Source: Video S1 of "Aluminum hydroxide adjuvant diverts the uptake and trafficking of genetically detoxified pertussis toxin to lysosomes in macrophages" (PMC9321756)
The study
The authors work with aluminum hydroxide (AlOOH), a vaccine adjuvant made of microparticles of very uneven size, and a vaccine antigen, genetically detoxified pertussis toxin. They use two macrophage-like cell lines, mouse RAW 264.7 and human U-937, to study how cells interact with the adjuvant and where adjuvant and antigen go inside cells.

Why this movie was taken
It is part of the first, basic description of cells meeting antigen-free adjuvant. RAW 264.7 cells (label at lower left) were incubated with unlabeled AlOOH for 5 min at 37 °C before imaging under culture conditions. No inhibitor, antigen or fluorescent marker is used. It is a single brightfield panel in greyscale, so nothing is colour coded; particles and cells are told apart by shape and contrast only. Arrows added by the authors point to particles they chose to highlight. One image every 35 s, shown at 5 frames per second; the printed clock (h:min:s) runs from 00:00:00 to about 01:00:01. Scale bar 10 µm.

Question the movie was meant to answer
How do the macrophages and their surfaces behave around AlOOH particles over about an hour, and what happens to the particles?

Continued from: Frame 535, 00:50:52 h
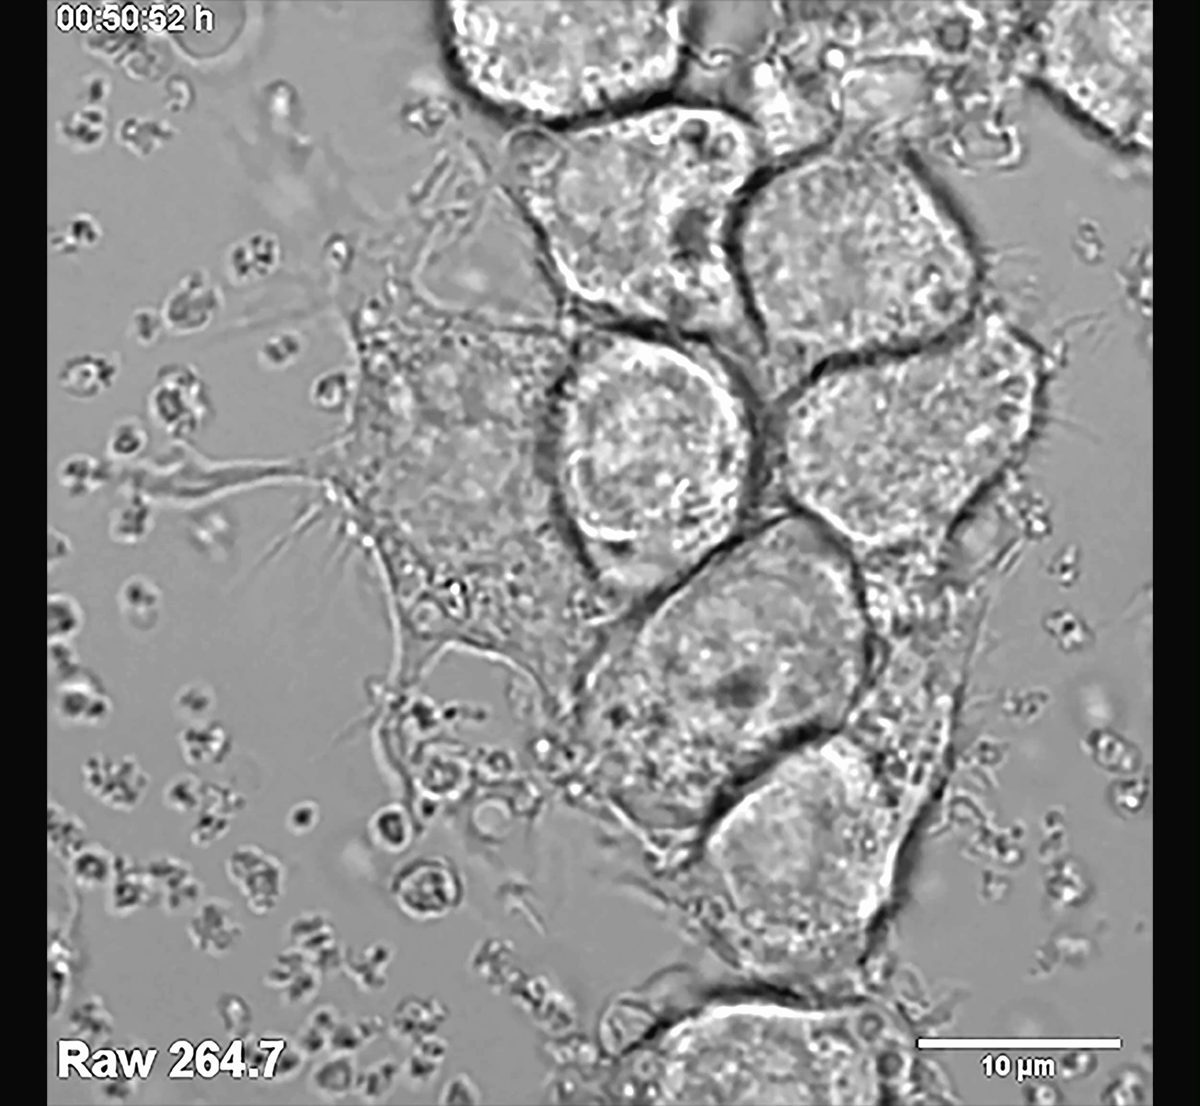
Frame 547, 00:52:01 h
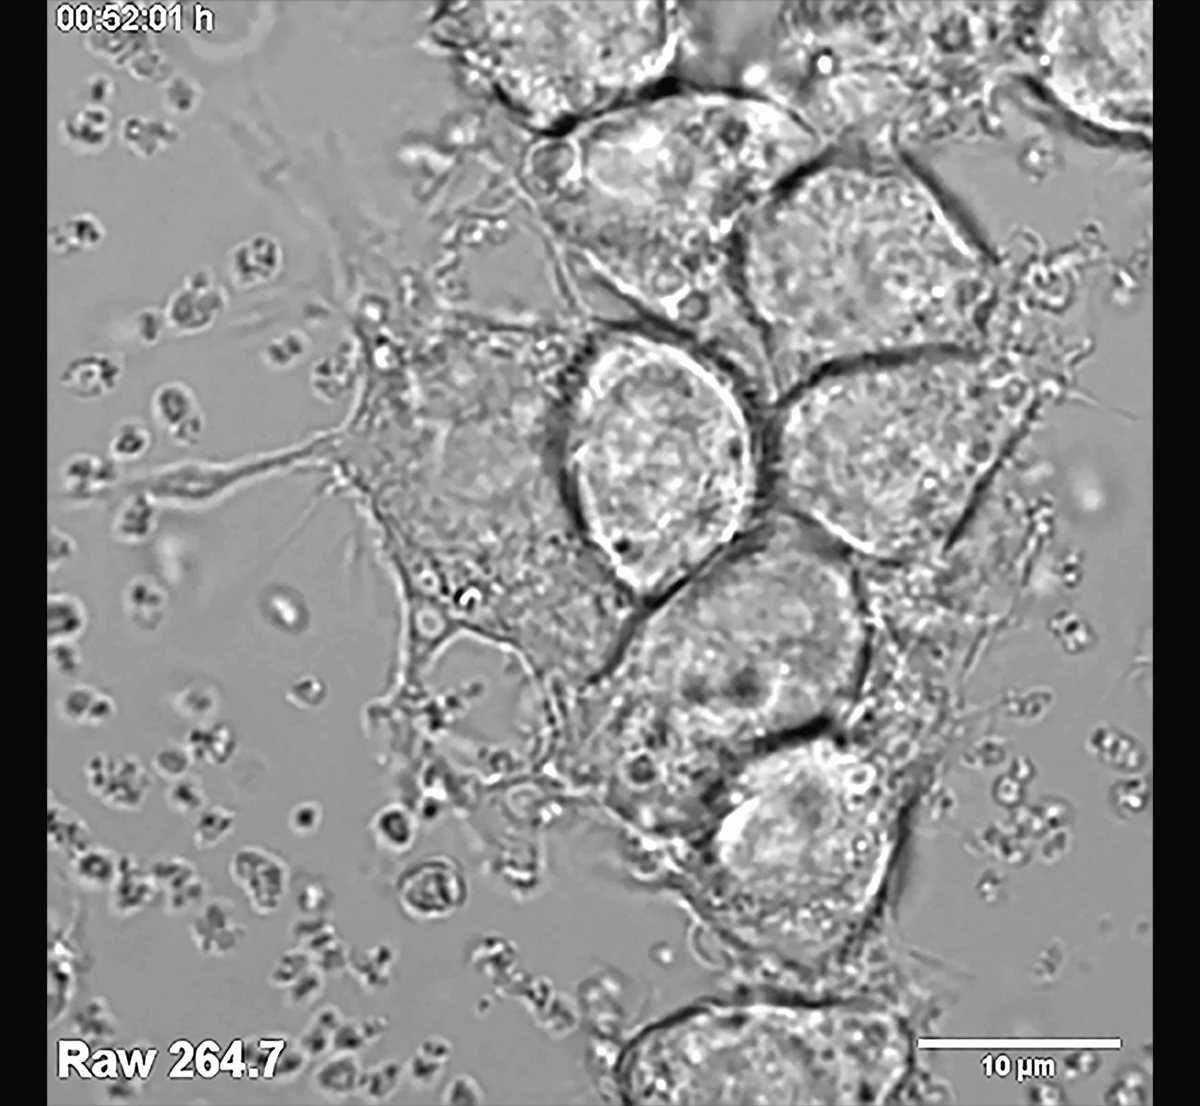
The macrophages keep contracting and reworking their borders, while their internal compartments change faster than a simple cargo-storage picture would predict. In the upper cell, the dark patch beside its neighbour shrinks toward their shared border and fades, and a ringed compartment of 1–1.5 µm stands out near the lower margin. That weakens my reading of the patch as a persistent AlOOH-laden compartment; a shifting cell overlap or changing depth may explain it. The 2 µm ring at this cell's outer corner persists.

Between the leftmost and lower cells, membrane now surrounds a patch of substrate that still holds a few grains, so clearance there was incomplete. The pale ring at this fold shrinks somewhat but keeps a rounded outline as it moves about 1.5 µm toward the lower cell, while a separate ruffle crumples below it; a macropinosome stays plausible. The leftmost cell holds a similar pale ring of about 1.5–2 µm at its tapering lower corner, inside the outline. The adjoining lower cell shows a dark-centred round body, possibly a phagosome, though its entry was not seen.

On the opposite edge, branching filopodia become a granular tangle. The leftmost cell's long process stays taut, and the 3 µm body remains outside.

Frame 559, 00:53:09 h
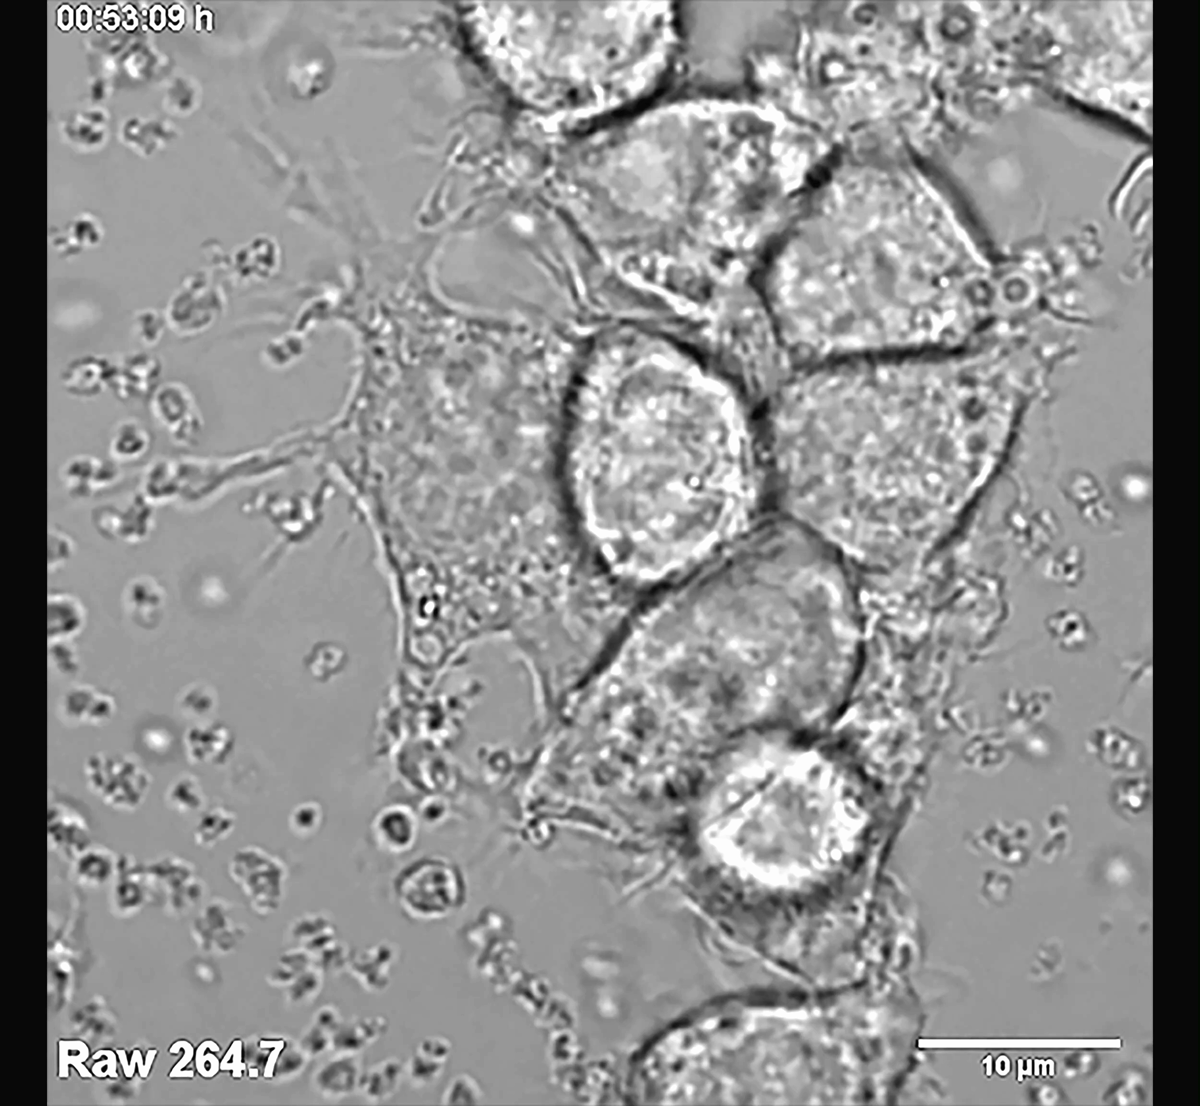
One lower macrophage contracts abruptly, the fastest change of cell shape in this stretch. From a broad, angular form it draws into a compact, bright ball within about a minute, leaving thin fibres and a folded skirt around it. Cortical actomyosin tension with partial loss of adhesion probably drives this; entry into mitosis is possible, but no chromosomes are resolved.

The adjoining lower cell pulls apart from the leftmost one, so the membrane that had ringed the patch of substrate opens. Grains remain along the leftmost cell's trailing margin, so this bridge had covered AlOOH without removing it. The round body I called a possible phagosome is no longer distinct.

The leftmost cell's pale ring stays round and moves about 1 µm into its narrowing corner, a good macropinosome candidate because it holds its shape. Its dense body slides another 2 µm outward. At its upper corner a loop formed and withdrew; an aggregate near there lifted out of focus at 00:52:35, so it more likely drifted than was captured, and the grain pair fixed beside it remains. Another aggregate has appeared beside the long process, probably freshly settled. The 3 µm body stays put.

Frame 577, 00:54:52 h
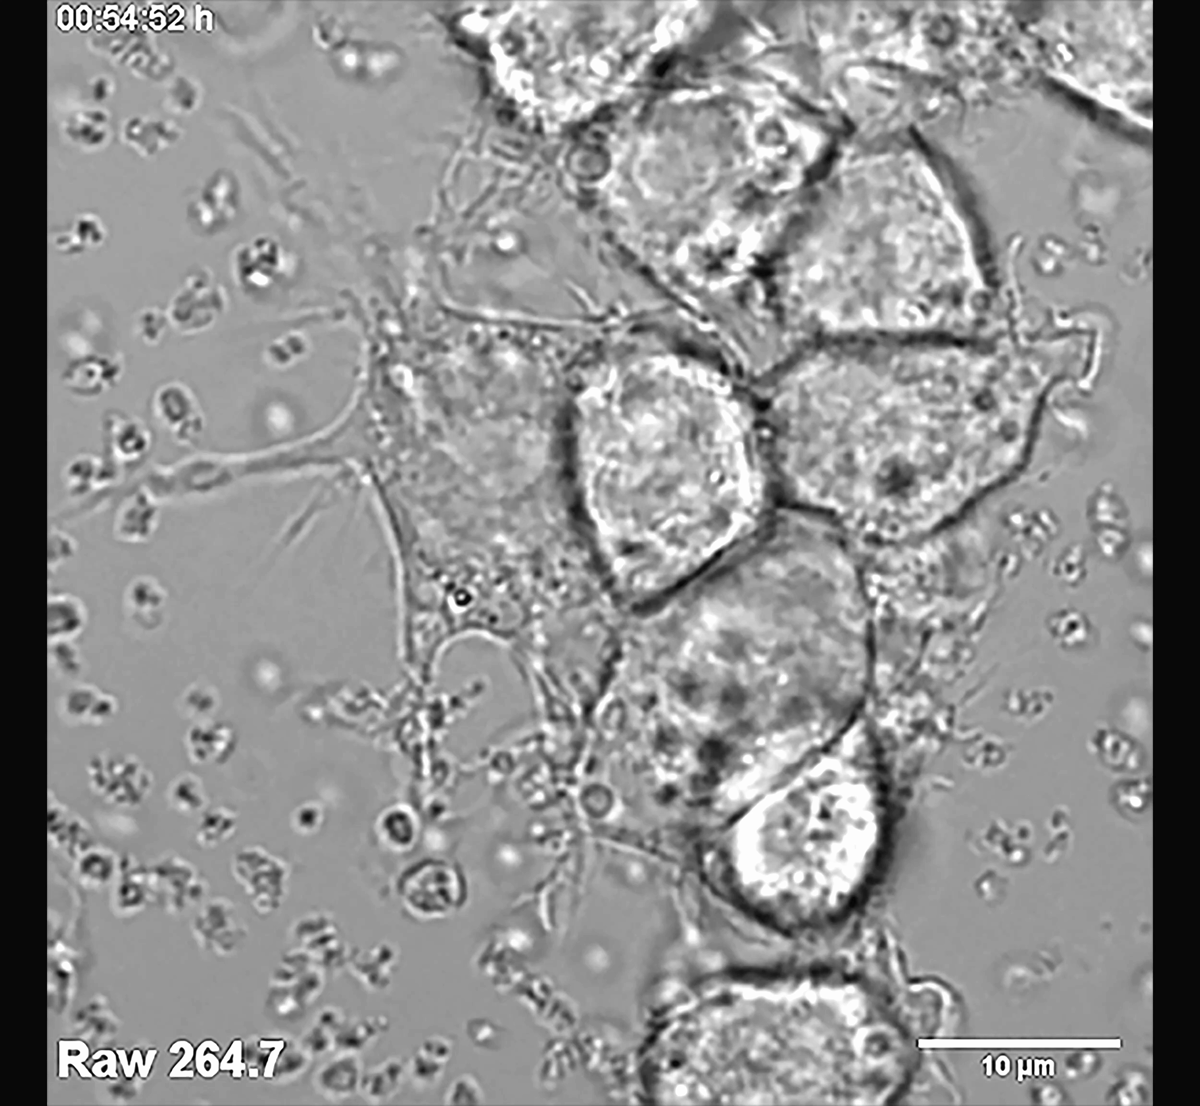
The rounded lower macrophage completes its retraction, then deforms against its neighbour. Its folded skirt draws in over about a minute, opening a gap from the cell below, and by 00:54:52 the ball has become a teardrop pressed along a straight border. Losing roundness so soon favours contraction with weakened adhesion over mitotic rounding, though it does not exclude mitosis.

The adjoining lower cell shows a pale round compartment of 1.5–2 µm from 00:54:18 at its ruffling corner, a better macropinosome candidate because it keeps its shape in two frames; no AlOOH is visible in it.

The leftmost cell's long process now continues as a strand beyond its aggregates. The aggregate that had just appeared beside it is gone, so I was probably wrong that it had settled; it may have drifted past or been captured. The same cell's dense body reverses, moving about 1.5–2 µm inward, more like back-and-forth motion than phagosome delivery. The 3 µm body and dark oval remain fixed outside.

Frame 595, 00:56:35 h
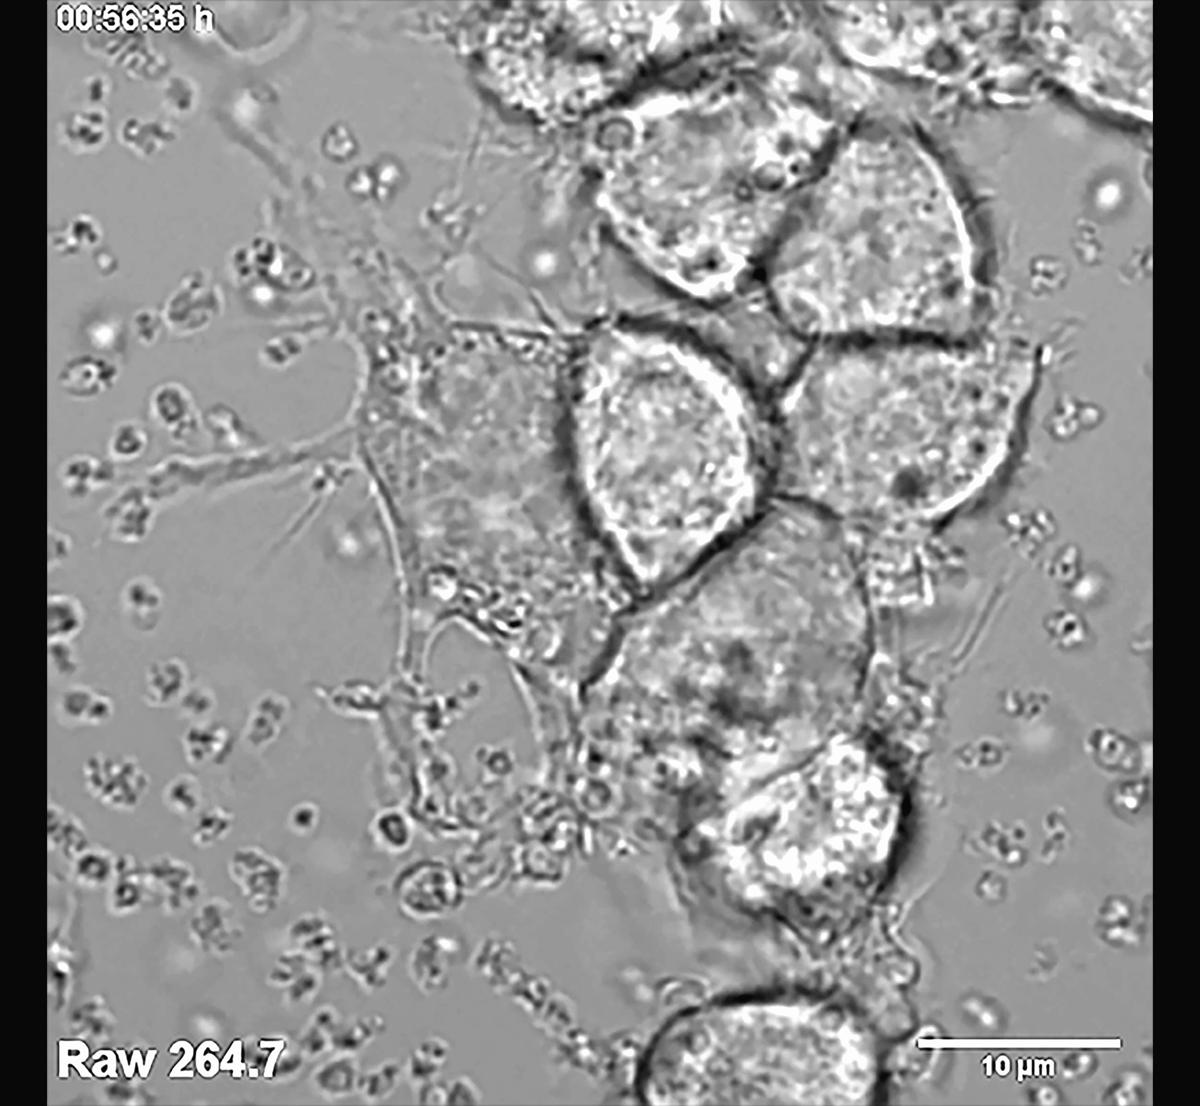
The rounded lower macrophage re-spreads, so its contraction was reversible. It pushes a flat skirt toward the cell below by 00:55:27, reaches it with thin strands at 00:56:01, and by 00:56:35 has a broader, less compact body. This argues strongly against mitosis and for a passing rise in cortical tension followed by renewed actin protrusion. On the opposite edge, a cell does the reverse: its pointed, ruffled extension collapses into a smooth arc, mostly in the last 35 s.

The adjoining lower cell keeps its pale round compartment throughout, strengthening the macropinosome reading. Beside it, a looping fold about 3 µm wide opens at 00:55:27, then crumples into a granular tangle among aggregates. That could trap AlOOH, but no closure is visible.

The leftmost cell's dense body gives way to several refractile granules along its concave margin; breakup, regrouping or focus could explain this. The upper cell's corner ring stays distinct, as expected of a lasting vesicle. The 3 µm body stays outside.

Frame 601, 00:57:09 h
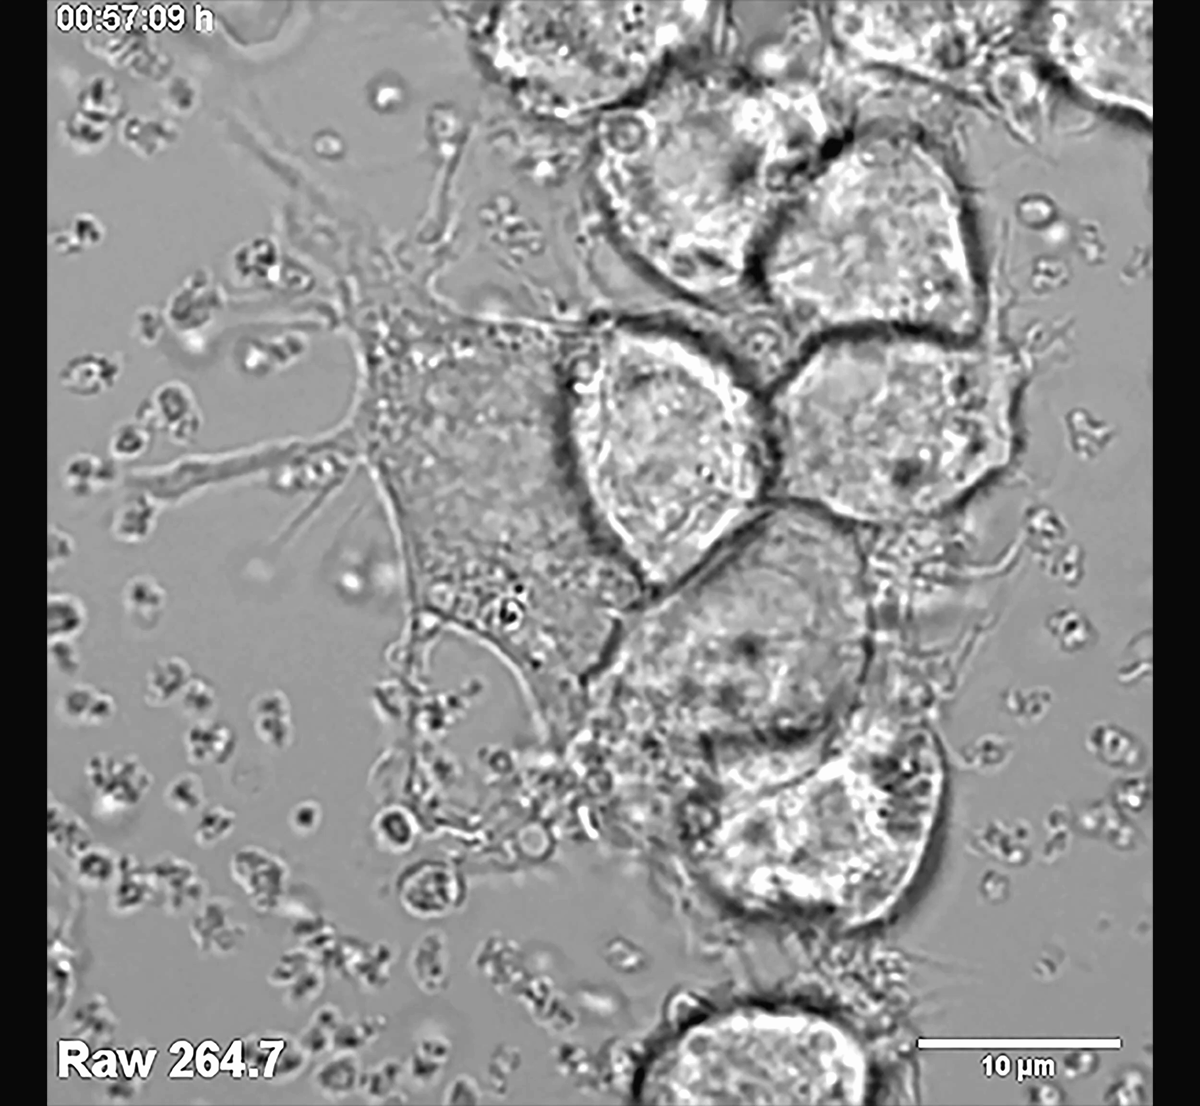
The re-spreading lower macrophage now expands mainly as a whole cell body, not as a thin sheet. Its outer side bulges about 2 µm into the medium behind a smooth edge, while the flat skirt toward the cell below gives way to thin strands and a granular patch. Relaxing cortical tension probably lets cytoplasm flow into the newly occupied area; dark granules now fill the bulge, but whether they hold AlOOH is unclear.

The leftmost cell fills in part of its concave lower margin. A sharp, dark-centred body about 1 µm across stands out inside it, so the earlier dense body probably did not break up. A straight process about 6 µm long now spans the gap between the cell above and the leftmost cell's upper fringe. It probably comes from the upper cell, and an aggregate lies at its upper end without visible uptake.

On the opposite edge, the smooth arc ruffles again, so that collapse was also brief. The lower cell's pale compartment is less distinct, while a second ring of about 2 µm appears among the tangled folds. The 3 µm body and dark oval remain outside.

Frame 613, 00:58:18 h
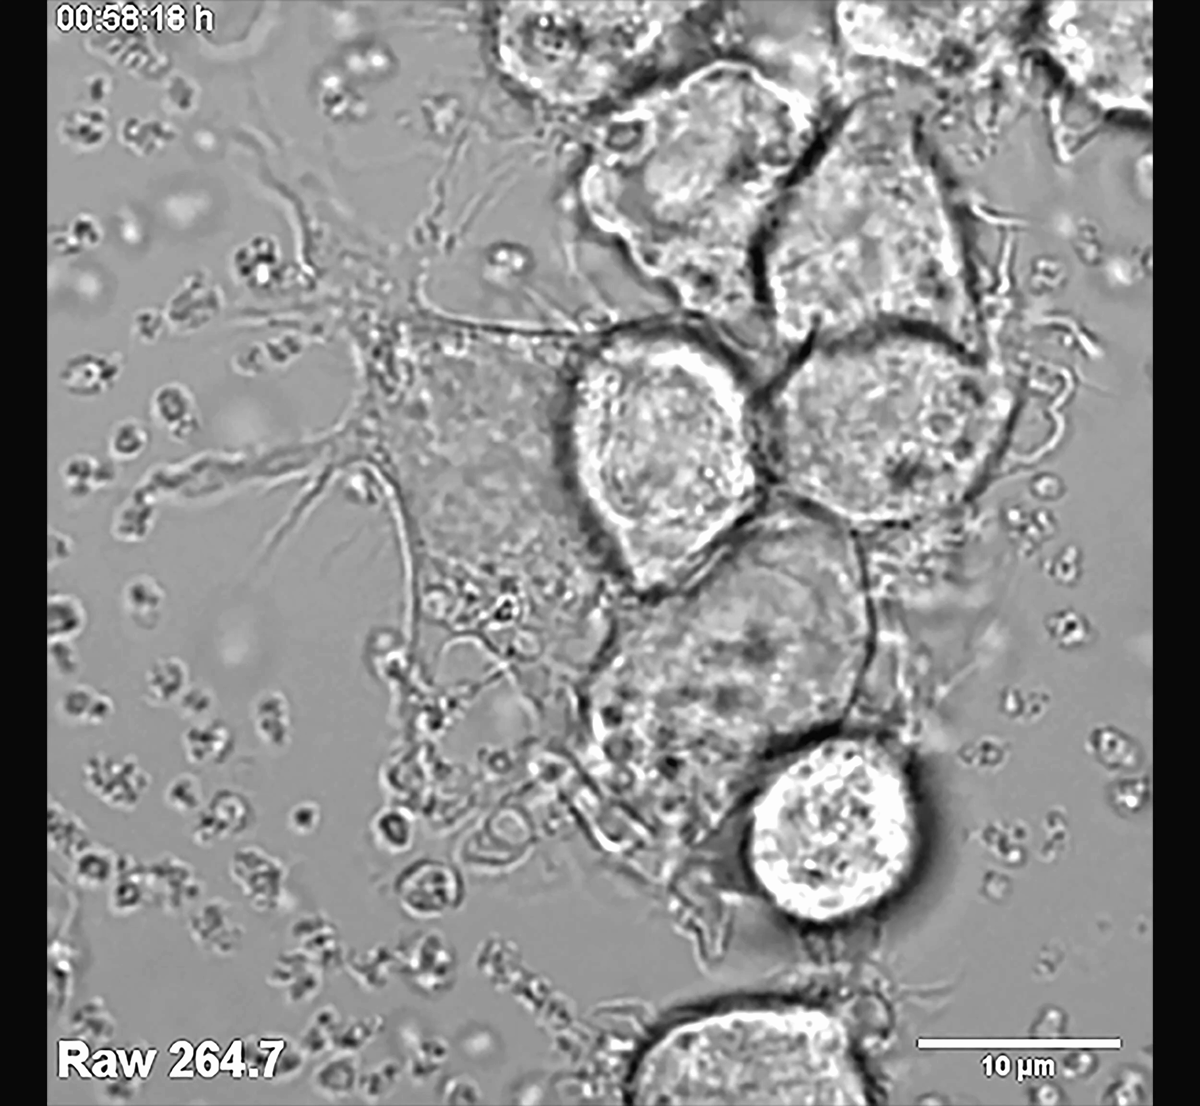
The lower macrophage contracts again, within 70 s of its renewed expansion, so its cortex seems to alternate between tension and relaxation. Its outer side is already compact by 00:57:44, and by 00:58:18 the cell is a bright sphere about 8 µm wide, leaving a flat skirt, a pointed fold and thin retraction fibres still attached. Actomyosin probably outpulls local adhesion again; the earlier re-spreading makes mitosis unlikely.

On the opposite edge, a cell throws out a looping fold about 3 µm long. A nearby aggregate disappeared before this fold formed, so drift explains its loss better than capture.

The process spanning the gap above the leftmost cell splays into thin parallel strands. The aggregate at that cell's long process's base is gone and a similar body lies closer to the margin, perhaps hauled in. Its sharp dark-centred body stays in place. The ring among the lower folds keeps its rounded, roughly 2 µm outline while a separate elongated fold curves beneath it. Its persistence over two minutes or so favours a vesicle over a passing curl of membrane, though it is not shown to be inside the cell. The 3 µm body beside it remains outside.

